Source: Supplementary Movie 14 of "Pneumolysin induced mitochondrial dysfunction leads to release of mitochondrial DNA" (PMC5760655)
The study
The authors ask whether and how pneumolysin (PLY), the pore-forming toxin of Streptococcus pneumoniae, affects mitochondria in human lung epithelial cells and lung tissue, using live-cell imaging.

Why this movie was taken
It is the unstimulated control in a set on the mitochondrial permeability transition pore (mPTP); companion movies use 1.0 and 0.1 µg/ml PLY. The cells are A549, a human alveolar epithelial line, with no toxin. They are loaded with calcein (green) in the presence of CoCl2; cobalt quenches calcein outside the mitochondria, so the remaining green signal is mainly mitochondrial, and its loss is read as pore opening. MitoTracker Orange (red) labels mitochondria; green and red together look yellow to orange. Grey is DIC (transmitted light). Single panel, confocal time-lapse. The printed clock runs from -60 to 800 s; time zero presumably matches toxin addition in the companion movies, but this is not stated. Scale bar 35 µm.

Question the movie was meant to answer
Without toxin, does the mitochondrial calcein signal change over the recording, and if so, how and in which cells?

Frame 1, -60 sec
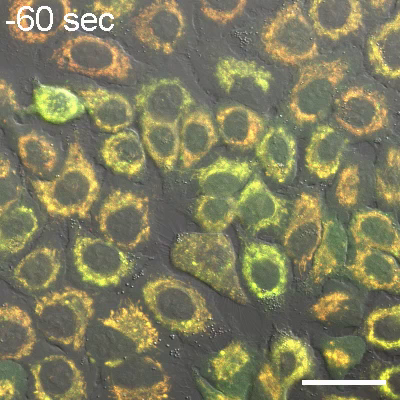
These A549 cells, a human alveolar epithelial line, are resting with their mitochondria gathered around the nucleus, and in nearly all of them the mitochondria still hold calcein. Esterases trap calcein throughout a cell, while cobalt quenches it in the cytosol but is largely kept out of the matrix by the inner membrane. That membrane normally stays tight enough to sustain the proton gradient that drives ATP synthesis. If the permeability transition pore opened for long enough, cobalt could enter and calcein could leave, so matrix calcein would fade. This toxin-free run tests whether that happens spontaneously or through dye loss and imaging alone.

At the start, calcein overlaps MitoTracker in perinuclear rings and caps, consistent with mostly closed pores. The balance varies widely between neighbours: some are MitoTracker-dominated, others calcein-rich, probably reflecting uneven dye loading, esterase activity or cobalt entry more than different pore states. Several cells also show faint calcein across the nucleus and cytosol, so quenching there is incomplete. One compact cell is calcein-bright throughout, and one broad, angular cell has dim, scattered puncta instead of a ring; either could be stressed or simply sit differently in the focal plane. Each cell must therefore be judged against its own starting signal.

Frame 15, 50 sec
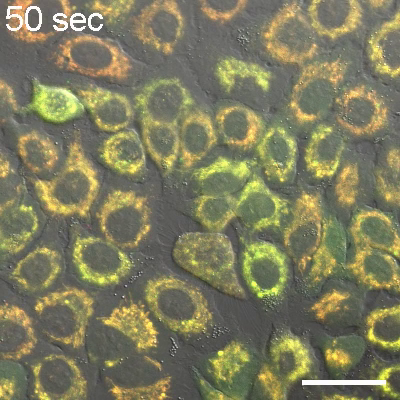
The A549 mitochondria keep their calcein through the first 110 seconds, so no cell shows evidence of sustained pore opening. The perinuclear calcein rings and caps keep their positions and their balance with MitoTracker, and nothing shifts as the clock passes zero. Calcein in cytosol and nuclei does not visibly rise or fall either, so cobalt quenching seems to be near a steady state. Dye loss and imaging have so far cost little, although brief pore flickers could be missed at this sampling.

The cells are not static. Small refractile granules near several mitochondrial rings rearrange, probably lipid droplets or other vesicles carried by motors through thin cytoplasm, which would fit with continuing ATP supply. The broad, angular cell smooths its blunt end and draws in its tapered tip slightly, perhaps through cortical contraction or weakened adhesion. Its dim calcein puncta remain, so this shape change comes without detectable pore opening.

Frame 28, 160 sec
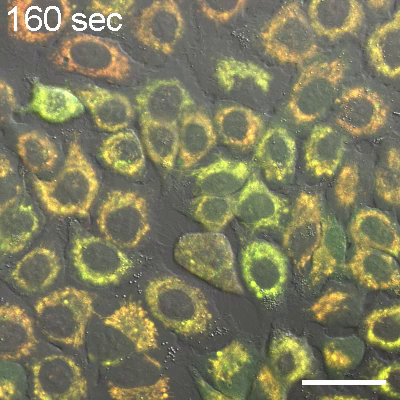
The A549 mitochondria still hold their calcein at 160 s, so nothing suggests sustained pore opening. Cells that began calcein-rich remain so, as do MitoTracker-dominated neighbours, and the faint nuclear and cytosolic calcein is about as strong as before. If cobalt were steadily leaking into the matrix, the rings should fade toward MitoTracker alone, and none visibly does. The persistence of each cell's own balance supports the idea that the differences come from loading rather than ongoing pore activity.

Mitochondria do shift slightly within some cells. In one calcein-rich cell the cap on one side of the nucleus looks a little more compact, probably through motor-driven transport or a small change in cell shape. Refractile granules keep shuffling nearby. The broad, angular cell draws in slightly further at both ends, continuing its slow contraction, yet keeps dim calcein and MitoTracker signal; whether it is stressed or simply remodelling its adhesions remains unclear.

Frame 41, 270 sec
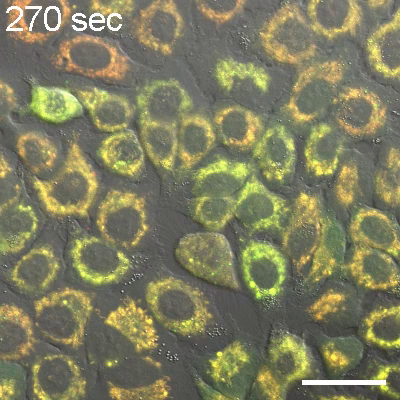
The mitochondrial inner membranes still keep calcein in and cobalt out in nearly every cell at 270 s, with none showing the large, lasting calcein loss expected of sustained pore opening. Calcein-rich rings stay bright and nuclear and cytosolic calcein stays faint, so there is no sign of matrix dye spilling out or of quenching weakening. The most MitoTracker-dominated cell, beside the compact calcein-bright one, may be an exception: its calcein is about 7% below its starting value, a drop too small to interpret alone.

The mitochondria remain mobile within this stable state. A thin tubule reaching out from one dense mitochondrial cluster buckles and its far end curls into a hook by 270 s, while its base still reaches the cluster. Pushing by motors or loss of tension along its track could bend it this way. Refractile granules beside a calcein-rich ring gather into a tighter group and then partly spread again, as expected for vesicles being shuffled locally.

The broad, angular cell continues its slow contraction, drawing in its tapered tip and rounding its opposite edge. Its puncta keep their calcein, which again argues that the shape change is not accompanied by sustained pore opening, though its weak signal makes small losses hard to judge.

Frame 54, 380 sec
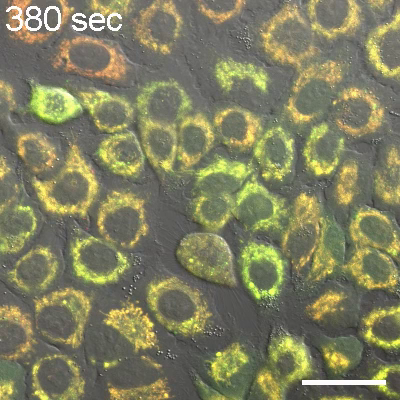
Most A549 mitochondria keep their matrices sealed to cobalt through 380 s: calcein in the typical cell is level with or slightly above its starting value, and no cell loses its ring. The most MitoTracker-dominated cell departs from this, its calcein now about 11% below its start and falling faster than its MitoTracker. That could be cobalt seeping into its matrix or brief, repeated pore openings; it is far from the collapse expected of sustained opening.

The broad, angular cell continues its slow remodelling. Its blunt end rounds further, its flank bulges toward a teardrop, and its tapered tip retracts about another 2 µm. Fine straight lines radiate from its edge across ground it has vacated, probably retraction fibres still anchored to the substrate while cortical tension pulls the body in. Its dim calcein puncta persist, and the outline shows no blebs or sudden swelling, which makes acute membrane failure less likely.

The hooked mitochondrial tubule straightens, and by about 310 s a gap separates it from its cluster. A short piece stays apart until about 370 s and lies against the cluster's edge by 380 s. Fission followed by renewed contact would look like this, but so would a thin linking stretch leaving and re-entering focus. Refractile granules beside a calcein-rich ring spread into a looser chain.

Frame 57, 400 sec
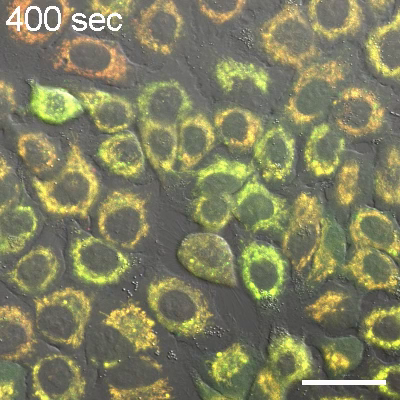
The A549 mitochondria still hold calcein and exclude cobalt at 400 s. Over these 20 seconds no cell loses its perinuclear ring, calcein-rich and MitoTracker-dominated neighbours keep their own balance, and the faint nuclear and cytosolic calcein does not change. This short interval adds no evidence of sustained pore opening, in keeping with the mostly stable control so far.

Organelle movement carries on at a faster pace than any cell-shape change. The short mitochondrial piece that came to lie against its dense cluster by 380 s stays there as a straight process, so the contact lasts at least 20 seconds; whether the membranes have fused cannot be told at this resolution. Nearby, the loose chain of refractile granules rearranges as individual granules change neighbours. The teardrop-shaped cell keeps its outline and dim calcein puncta, so its contraction is either paused or too slow to detect over 20 seconds.

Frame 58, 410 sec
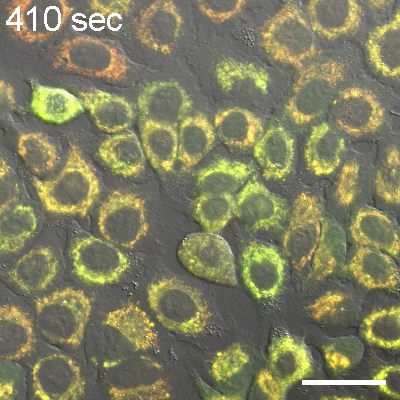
The A549 mitochondria keep their calcein at 410 s, with calcein-rich and MitoTracker-dominated cells each holding their own balance, so there is still no sign of sustained pore opening. Many cells change slightly at once in these 10 seconds: mitochondrial edges look finer in some, nuclear outlines clearer in others, and refractile granules lose or change contrast. Calcein and MitoTracker step down together in some cells and up together in others. Such a synchronous change across unconnected cells points to a small focal shift rather than a shared mitochondrial response.

The new plane is informative about the teardrop-shaped cell. A darker central area, probably its nucleus, now stands out among the dim puncta, suggesting that this cell is thick and that its mitochondria lie partly above or below the nucleus rather than in a flat ring. Its outline and calcein otherwise hold. The short mitochondrial process at the edge of the dense cluster fades in the same step, which fits it leaving the plane better than a sudden retraction.

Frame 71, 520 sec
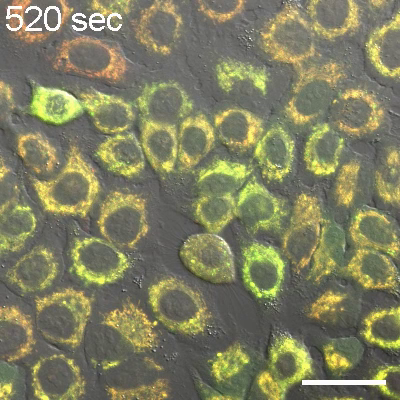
Most A549 mitochondria remain calcein-loaded and closed to cobalt at 520 s: calcein-rich rings stay bright and faint nuclear and cytosolic calcein shows no rise. Nearly nine minutes past clock zero, the control still shows no sustained pore opening across its cells. The most MitoTracker-dominated cell keeps drifting the other way, its calcein falling about 13% relative to MitoTracker since the start. Comparing the two dyes largely discounts the recent focal step, so this is probably a real, slow loss of matrix calcein in one cell.

The teardrop-shaped cell resumes its slow contraction. Its blunt end draws inward by about 1 µm and its tapered tip shortens slightly, leaving a more compact body, so the remaining adhesion at the tip is probably giving way to cortical tension. Its scattered puncta still hold calcein, and the margin stays smooth, without blebs. Rounding before division would be another explanation, but no condensed chromosomes are visible to support it.

In the calcein-rich cell beside it, the compact bright clumps that have marked its ring since the start hold their places and their signal, so its mitochondrial arrangement is steady while its neighbour contracts.

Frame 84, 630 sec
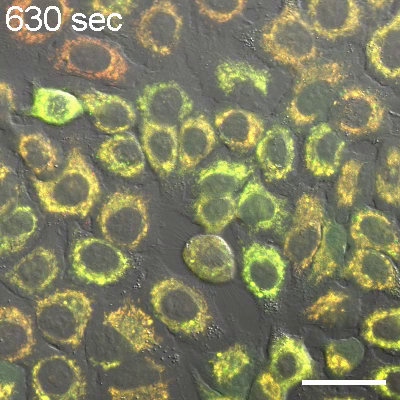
Most A549 mitochondria stay calcein-loaded at 630 s. Calcein-rich rings remain bright, and faint nuclear and cytosolic calcein does not build up. More than ten minutes past clock zero, unstimulated cells show no general pore opening; only the most MitoTracker-dominated cell continues its slow relative loss, now about 15% against MitoTracker, while its ring stays intact.

The contracting cell nearly loses its teardrop shape: its tapered tip blunts gradually until the body is close to oval. This supports the earlier idea that its last strong adhesion is yielding to cortical tension. Its dim puncta keep both calcein and MitoTracker, and its margin stays smooth, so rounding is still not accompanied by visible membrane failure or mitochondrial calcein loss. Early detachment or rounding before division both remain possible.

In the cell with the fringed mitochondrial cluster, some projections shorten into stubby tips while others extend on the opposite side. By about 600 s one short rod lies separate from the cluster's edge, which fits fission or a thin link out of focus. The refractile granules keep regrouping into loose chains, so intracellular transport probably continues.

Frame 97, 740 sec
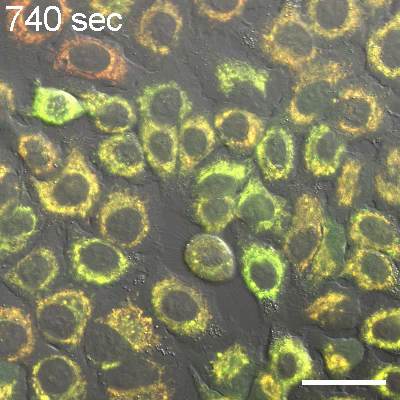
Most A549 mitochondria still hold calcein and exclude cobalt at 740 s, with no lasting rise of nuclear and cytosolic calcein. More than twelve minutes past clock zero, neither general pore opening nor general dye loss is evident. The most MitoTracker-dominated cell goes on losing calcein slowly, now about 18% relative to MitoTracker, so a steady leak or repeated brief openings fits it better than one lasting opening.

The contracting cell slowly rounds further from an oval, its former tip now barely marked. The strong relief along its smooth edge in transmitted light fits a thicker, more rounded body. Its puncta keep dim calcein and MitoTracker around a darker, probably nuclear centre, so the cell has changed shape without visible mitochondrial calcein loss. Faint coarse streaks cross that centre in transmitted light, but they are no stronger than the texture in some other nuclei, so they do not establish condensed chromosomes. Early detachment and rounding before division remain unresolved.

In a nearby calcein-rich cell, the mitochondrial cap gradually forms a more sharply bounded crescent against the nucleus. Its signal persists, so mitochondria have probably repositioned or come into a different focal plane rather than lost calcein.

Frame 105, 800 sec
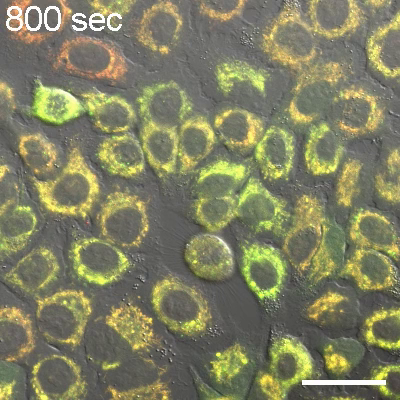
Nearly all the A549 mitochondria still hold calcein and exclude cobalt at 800 s, the end of the recording. Without toxin, no wave of loss crosses the field and no cell drops out in more than 14 minutes. Most cells have instead drifted about a tenth toward calcein, because MitoTracker declined while calcein held, probably through MitoTracker bleaching or loss. The most MitoTracker-dominated cell alone among the well-visible cells went clearly the other way: its calcein fell by about 30%, and by about 19% relative to MitoTracker, with its ring intact. Slow cobalt entry or repeated brief pore openings could do this; the dyes cannot tell which.

The contracting cell is now a smooth, nearly round body about 20 µm across, its footprint a little over half that at the start. Its dim calcein and MitoTracker puncta still surround a darker centre, and its balance between the dyes shows no sign of calcein loss. Early detachment and rounding before division remain unresolved.

The sharply bounded mitochondrial crescent in the nearby calcein-rich cell persists through this last minute.

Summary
The inner membrane of these A549 mitochondria keeps calcein in the matrix and cobalt out, so lasting opening of the permeability transition pore should show as calcein loss. At -60 s calcein overlaps MitoTracker in perinuclear rings and caps, with calcein-rich and MitoTracker-dominated cells side by side. No cell loses its ring up to 800 s, and nothing changes at clock zero. Calcein averaged over the field stays within a few percent of its start, while MitoTracker falls by about 9%, so nearly all cells drift about a tenth toward calcein, the opposite of pore opening and probably MitoTracker loss or bleaching. One cell is an exception: the most MitoTracker-dominated one slowly loses about 30% of its calcein, or about 19% relative to MitoTracker.

The cells remain active. Refractile granules regroup throughout, and a mitochondrial tubule curls into a hook, appears to separate from its cluster by 310 s and touches it again by 380 s. A focal change at 410 s explains some smaller shifts. One broad, angular cell contracts into a teardrop by 400 s, an oval by 630 s and a nearly round body by 800 s, leaving probable retraction fibres, while its dim puncta keep calcein. Most neighbours barely change shape.

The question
Without toxin, mitochondrial calcein shows no general loss, in calcein-rich or most MitoTracker-dominated cells. The frames at -60, 270, 400, 630 and 800 s show the same cells keeping their rings. The readout can detect opening: by 800 s in the companion movies, mitochondrial calcein falls by more than 90% at 1.0 µg/ml PLY and by roughly half at 0.1 µg/ml. The movie therefore answers the question clearly for large losses; dye loss and imaging do not imitate them. The slow partial loss in one cell shows that single unstimulated cells can drift, and brief flickers would escape 10-second sampling. One field cannot show how often this happens.

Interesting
First, one cell rounds up smoothly over about 14 minutes, its footprint shrinking by a little over 40%, without blebs and with mitochondria scattered rather than in a ring. It could be entering mitosis or detaching. In HeLa cells, both mitotic and detaching cells round up over about 15 minutes and leave retraction fibres (PMC10165398), so shape alone cannot decide; no condensed chromosomes or division are established. A live DNA dye, an annexin V probe and longer imaging would separate these.

Second, the most MitoTracker-dominated cell began with the least calcein per MitoTracker and lost more, while its neighbours did not. A cobalt leak, repeated brief pore openings or a low membrane potential could each contribute; confidence that the loss is real is good, but its cause is unknown. A potential dye in the same cell, cyclosporin A, and a cobalt-free control would help. Uneven esterase activity or cobalt entry probably explains the wider differences between neighbours.

Third, the tubule's apparent separation and renewed contact, and a short rod that later lies free of the same cluster, could be local fission and fusion, but confidence is low because thin links can leave focus. Z-stacks with a matrix-targeted fluorescent protein and Drp1 inhibition would test it.

